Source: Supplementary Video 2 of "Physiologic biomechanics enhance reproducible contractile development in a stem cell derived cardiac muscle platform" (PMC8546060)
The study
The authors print fibronectin rectangles onto soft elastic silicone (PDMS, 8 kPa) and seed them with purified cardiomyocytes made from human pluripotent stem cells, aiming for 6-12 cells per rectangle. They call the resulting cell strips two-dimensional cardiac muscle bundles (2DMBs) and use them to study contraction and development.

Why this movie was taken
It gives a large-field view (10X, live, transmitted light, no fluorescent marker) of many patterns on one PDMS substrate. Each printed rectangle is 308 x 45 µm, with its long axis horizontal here and a gap of bare PDMS around it. Single panel. The black rectangles are annotations added by the authors around some of the 2DMBs. No drug or mutation is mentioned for this movie. The exact cell line, culture day and frame interval are not stated, and no clock or scale bar is visible.

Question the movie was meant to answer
How are the patterns occupied by cells, what movement, if any, does each strip show, and how does it relate to that of its neighbours?

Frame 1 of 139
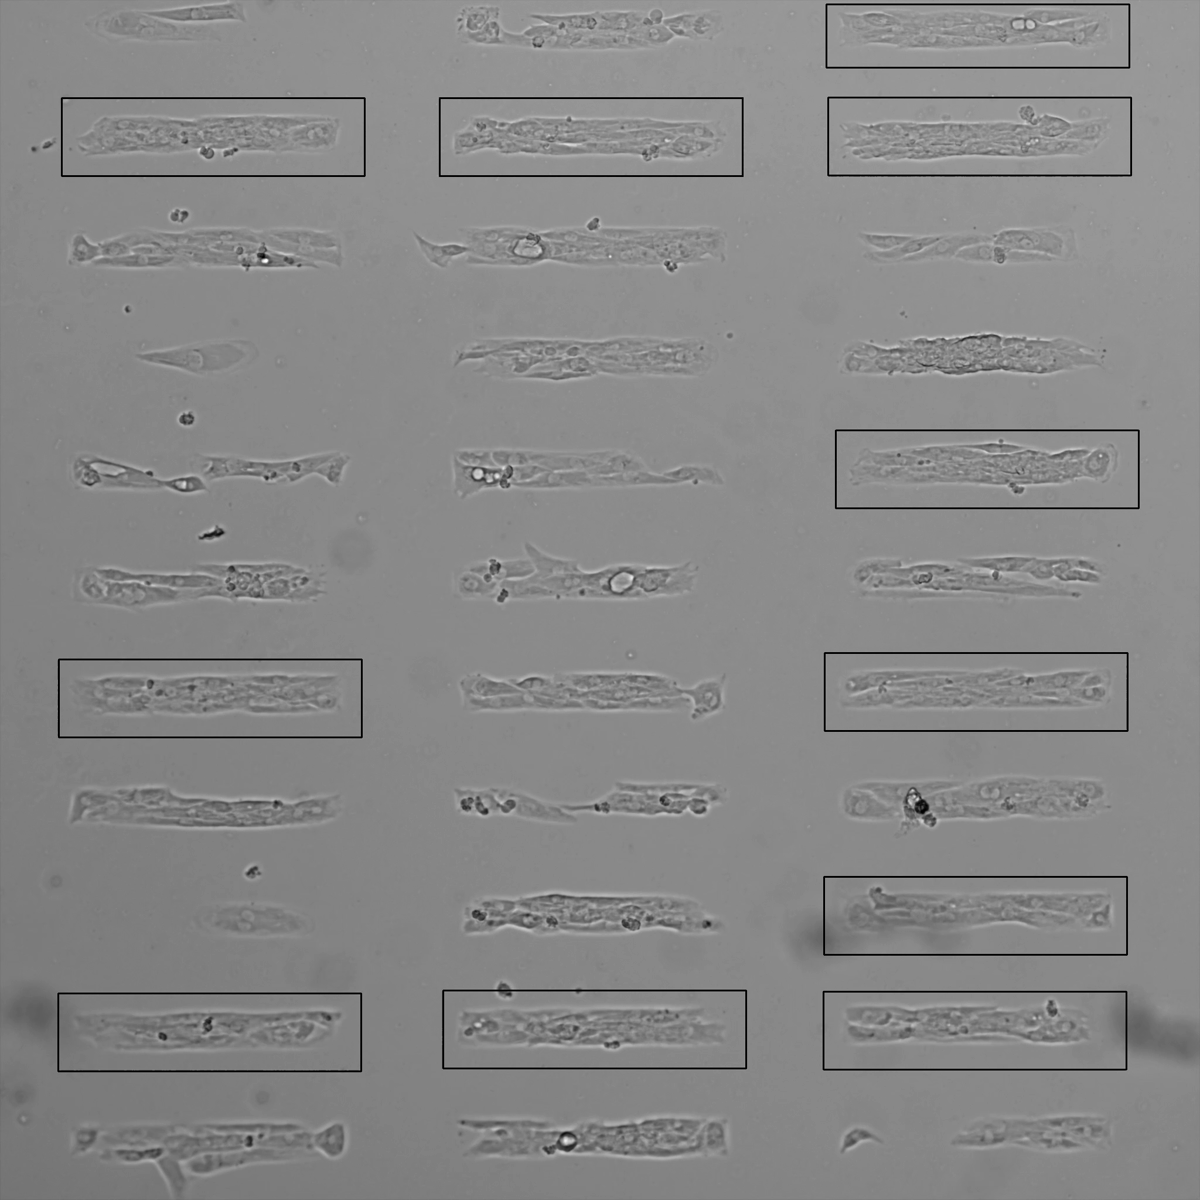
Human stem cell-derived cardiomyocytes are held here in small, separate muscle strips, because they attach through integrins to printed fibronectin and have little to grip on the bare PDMS between patterns. In cardiomyocytes generally, an action potential admits calcium, which triggers further release from the sarcoplasmic reticulum and lets myosin pull on actin; gap junctions carry excitation between touching cells, and the soft silicone yields to the pull. Stem cell-derived cardiomyocytes often fire spontaneously, so each strip could pace itself, and the movie can test whether cells within a strip shorten together and whether separate strips keep their own timing.

Occupancy is uneven at the start. In the boxed strips, elongated cells lie side by side along the long axis and fill most of the rectangle, which should favour end-to-end force and continuous coupling. Elsewhere one or two cells spread over part of a pattern, or two cell groups are joined only by a thin process, probably a weak path for excitation and force. A few cells reach past the pattern edge, so confinement is imperfect, and rounded, dark bodies on some strips are probably dead or poorly attached cells. One frame cannot show whether any strip is contracting or relaxed, and sarcomeres are not resolved.

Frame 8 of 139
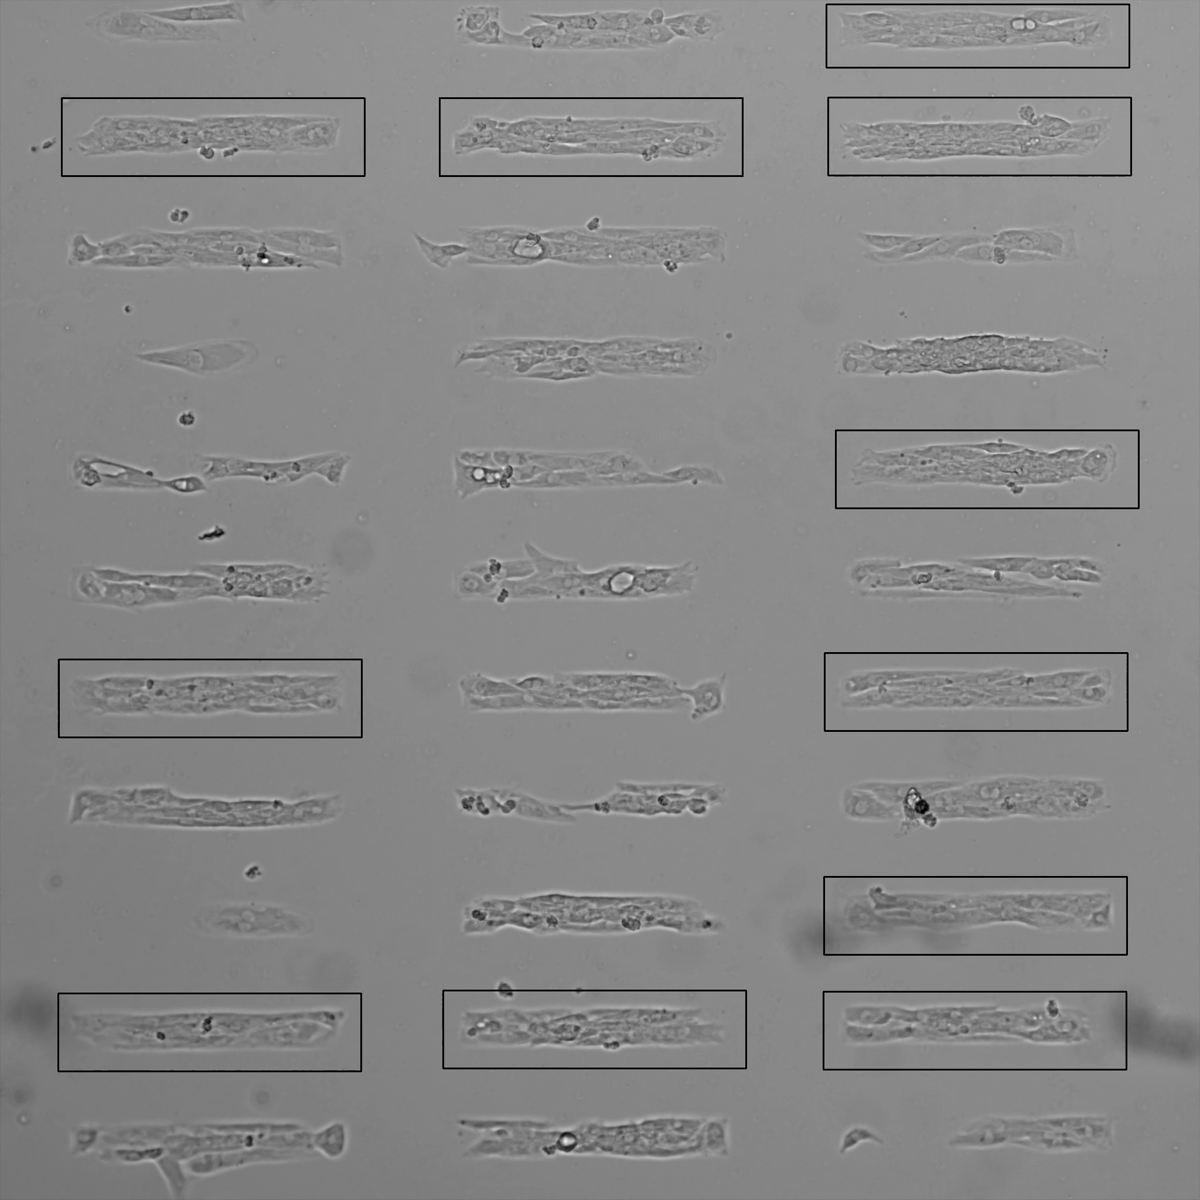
Many strips are already beating, and they are caught at different points of the cycle. In the right column, the densely packed, unboxed strip three patterns above the mid-height boxed one is relaxing: its ruffled, high-contrast lower edge smooths and both tips move outward, about 3% of its length in all, within four or five frames. That fits calcium returning to the sarcoplasmic reticulum, crossbridges detaching and the stretched silicone recoiling. The left column's lower boxed strip and the right column's loosely filled strip below the second unboxed gap re-extend in the same frames.

Other strips do the opposite. The boxed strip directly below the densely packed one starts to shorten just as that one comes to rest, and the middle column's lower boxed strip draws both ends in. The two cell groups joined by a thin process also shorten, and they do so together. Adjacent strips out of step is what separate pacing across bare PDMS would predict. Just over half of the strips hold their length, probably between beats. Occupancy is unchanged, as expected if migration is much slower than beating.

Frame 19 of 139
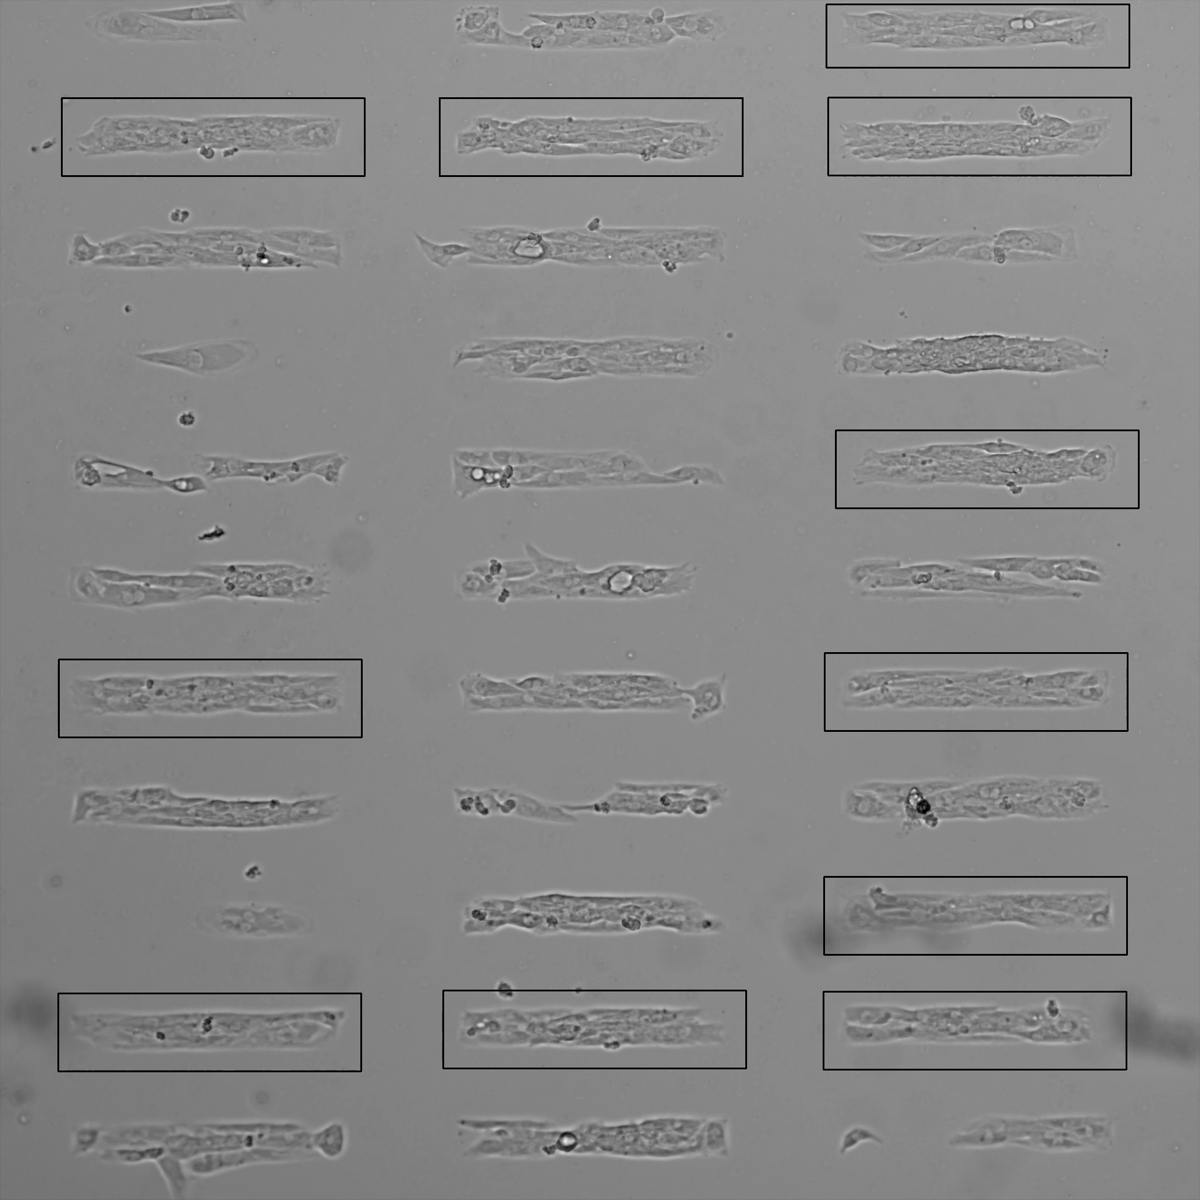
Individual strips are in different phases of a beat, and several shorten strongly. In the left column, the cardiomyocytes of the unboxed strip just below the mid-height boxed one draw both ends inward from about frame 14. The top boxed strip in the right column does the same, as does the boxed strip in the upper middle column. The boxed strip below the densely packed one reaches full shortening, over 4% of its length, near frame 16 and begins to let go. In the upper middle column, the strip level with the lone tapered cell instead re-extends, and the two groups joined by a thin process relax together. These opposite changes argue against stage drift and fit separate pacemaking, since no gap junctions bridge the bare PDMS.

Both ends moving inward is what crossbridge force carried through the cell chain to the fibronectin attachments would produce on yielding silicone. The lone cell low in the left column also shortens, its interior becoming compact and grainy, although it touches no other cell. The densely packed strip stays long and smooth, at rest after its relaxation. Occupancy is unchanged.

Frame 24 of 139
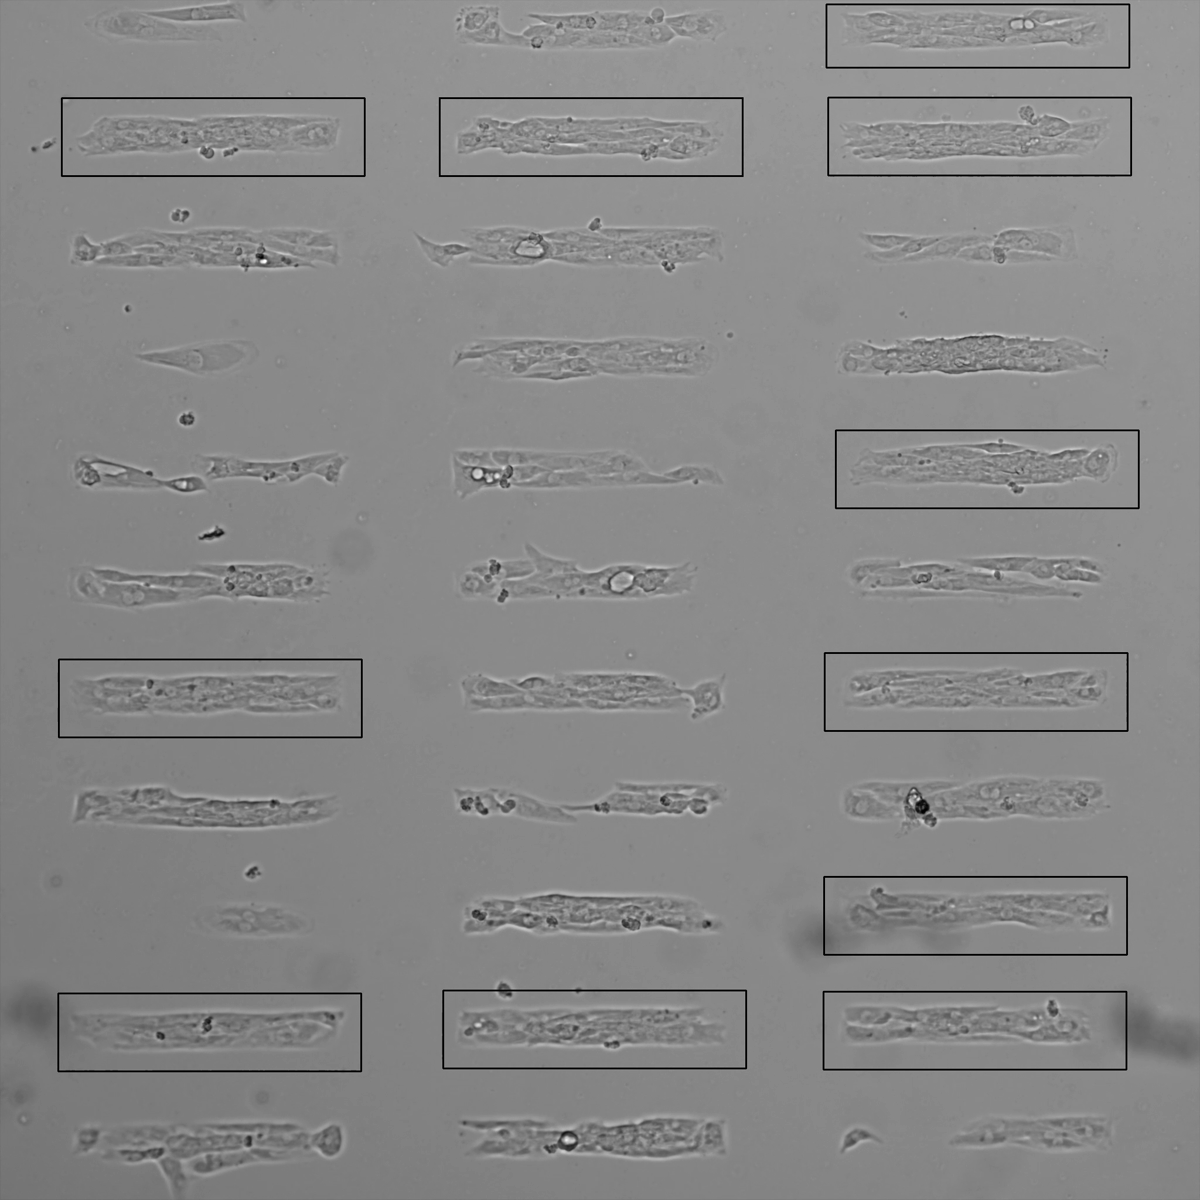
The lone cardiomyocyte on the sparsely filled pattern low in the left column is relaxing. It reached its shortest, grainiest state near frame 18 and is now about halfway back to its long, smooth outline. That fits calcium being pumped back into the sarcoplasmic reticulum, crossbridges detaching, and the silicone re-extending the cell. It touches no neighbour, so this beat was probably fired by its own automaticity. Texture and length change together, so a focus shift alone is unlikely.

In the right column, the boxed strip above the mid-height boxed one lengthens clearly at both ends, carrying the dark body on its lower edge outward and ending the contraction just seen. The mid-height boxed strip does the reverse and completes its shortening, while the loosely filled strip between the two stays still, so three patterns in a row are in three different states. Elsewhere the bottom strips of the left and middle columns shorten within these few frames. Occupancy is unchanged.

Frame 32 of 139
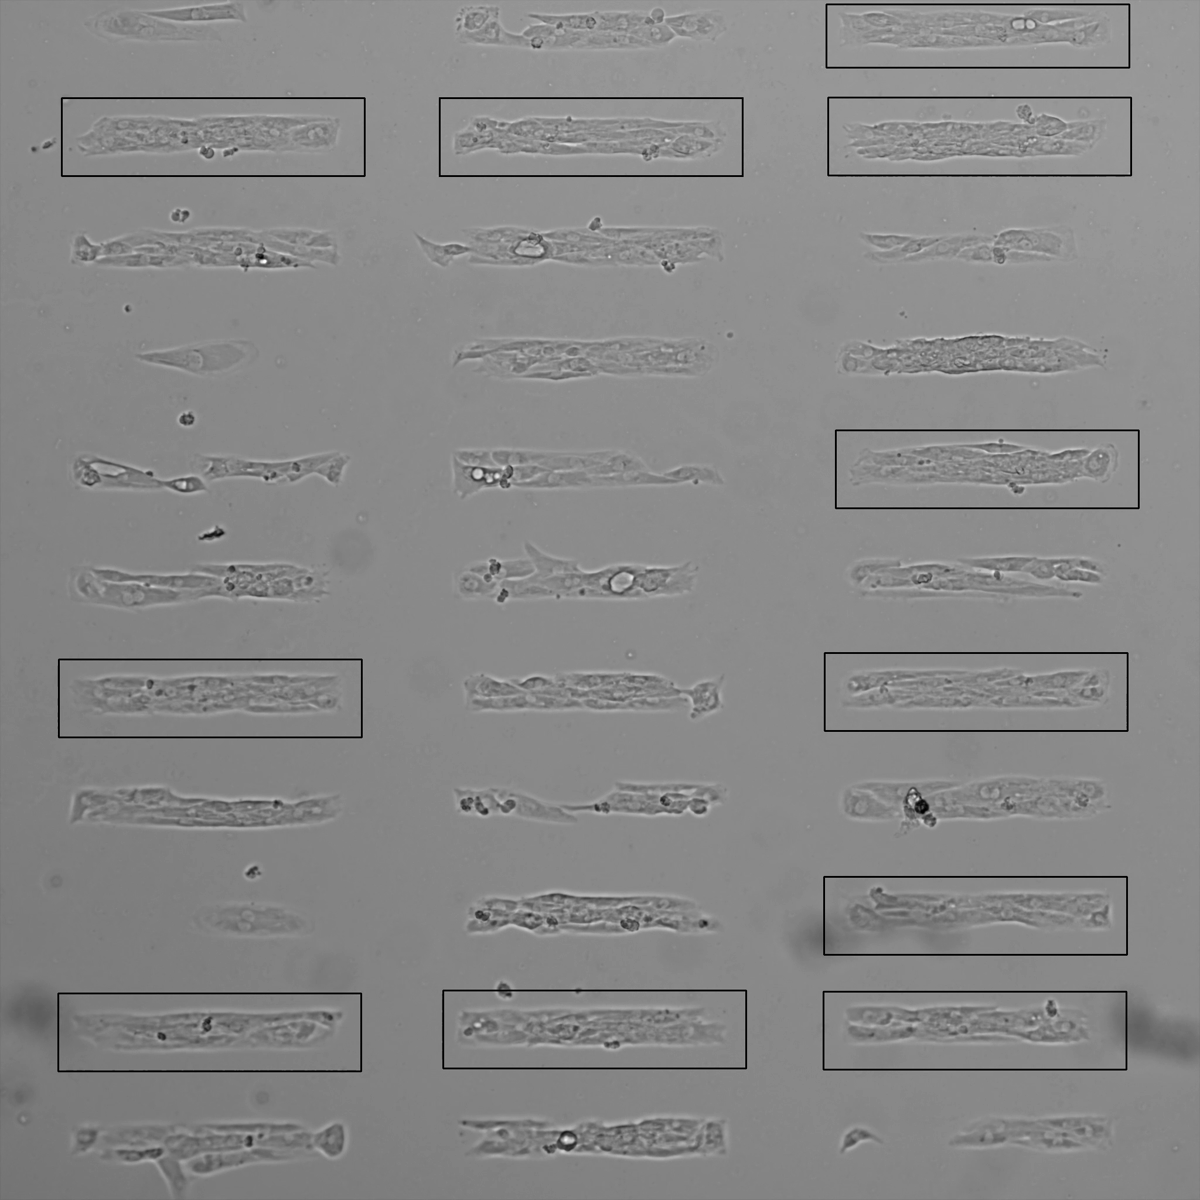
Neighbouring muscle strips are moving in opposite directions, a strong sign that each keeps its own beat. In the right column, the top boxed strip lengthens at both ends and comes to rest by about frame 29, while the boxed strip just below it shortens by about 4%, drawing the dark body on its upper edge inward. Stage drift would shift both strips the same way, and excitation shared across the bare PDMS should make them contract together.

The unboxed strip below the mid-height boxed one in the left column, earlier seen shortening, now re-extends at both ends, completing a contraction of about 16 frames. The return to its earlier length fits elastic recoil of the silicone as crossbridges release, rather than migration. Level with the lone relaxing cell, the crowded middle-column strip pulls its ends and attached dark bodies inward, with displacement growing from the middle toward both tips, so its cells generate force as one coupled unit. The lone cell finishes re-extending while that strip shortens. Occupancy is unchanged.

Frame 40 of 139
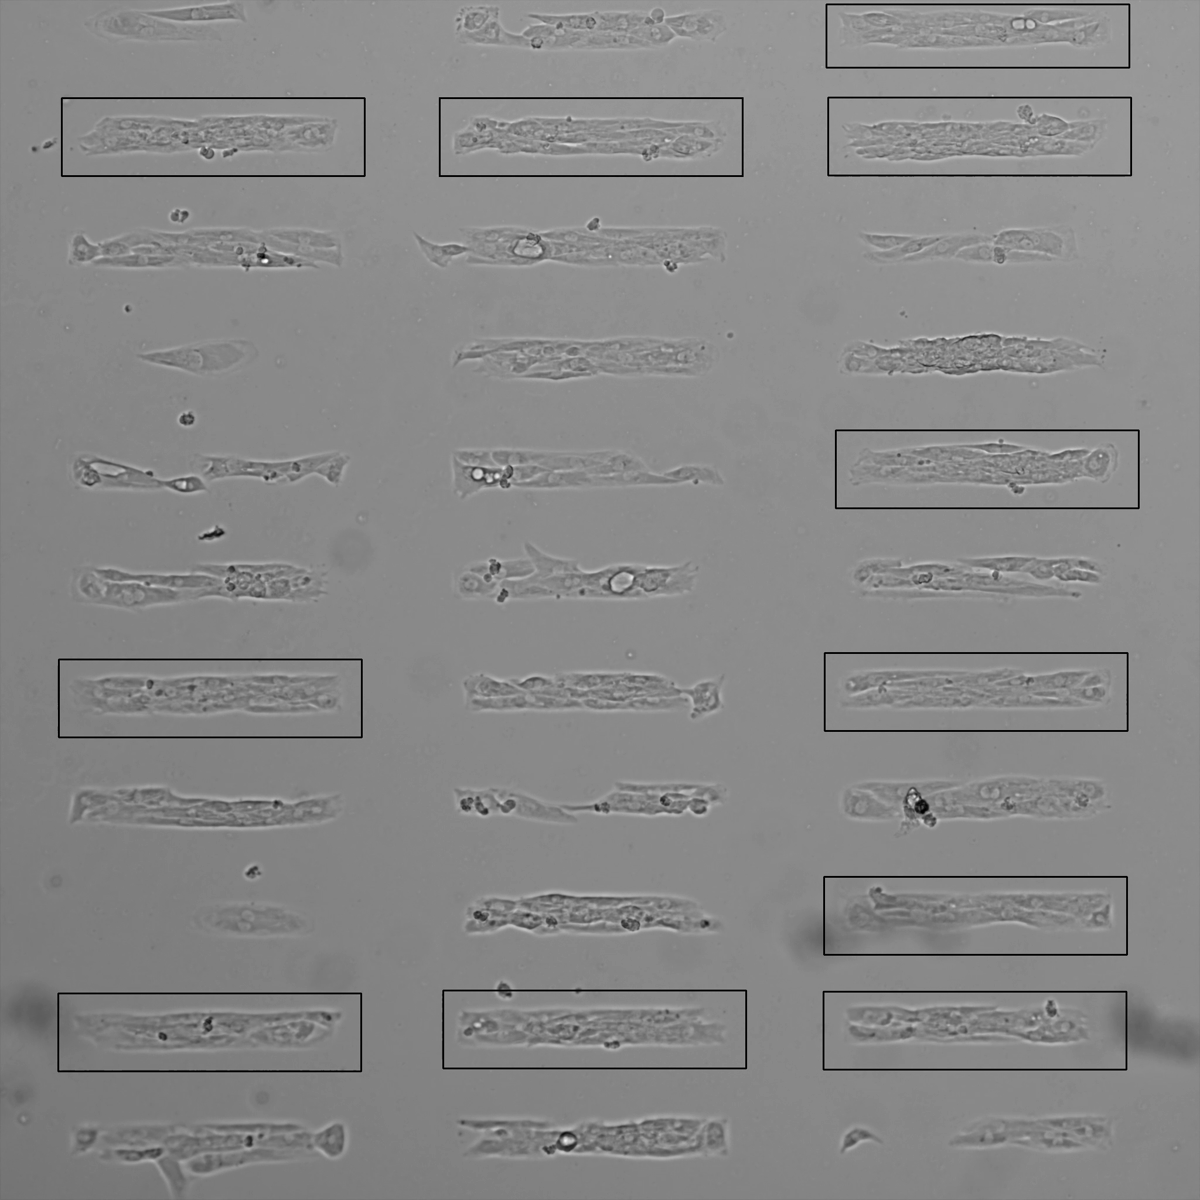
The densely packed strip singled out early in the right column contracts. From about frame 36 its smooth edges turn ruffled and notched while both tips move inward, and by the end it has made most of a shortening of nearly 4%. This fits calcium release switching on crossbridges across coupled cells, which pull on the adhesions at both ends while their margins buckle or thicken. It returns the strip to the ruffled, short state in which it began, so ruffling and shortening belong to the same beat, although a focus shift as the cells thicken could add to the contrast.

The boxed strip below stays at rest, and the sparsely filled strip above is relaxing, so this activation does not cross the bare PDMS. In the upper left, the boxed strip contracts strongly from about frame 35, just as the strip beneath it re-extends. That strip's middle-column neighbour with the large vacuole also relaxes, its attached dark bodies moving apart. The lone tapered cell begins to shorten as well. Occupancy is unchanged.

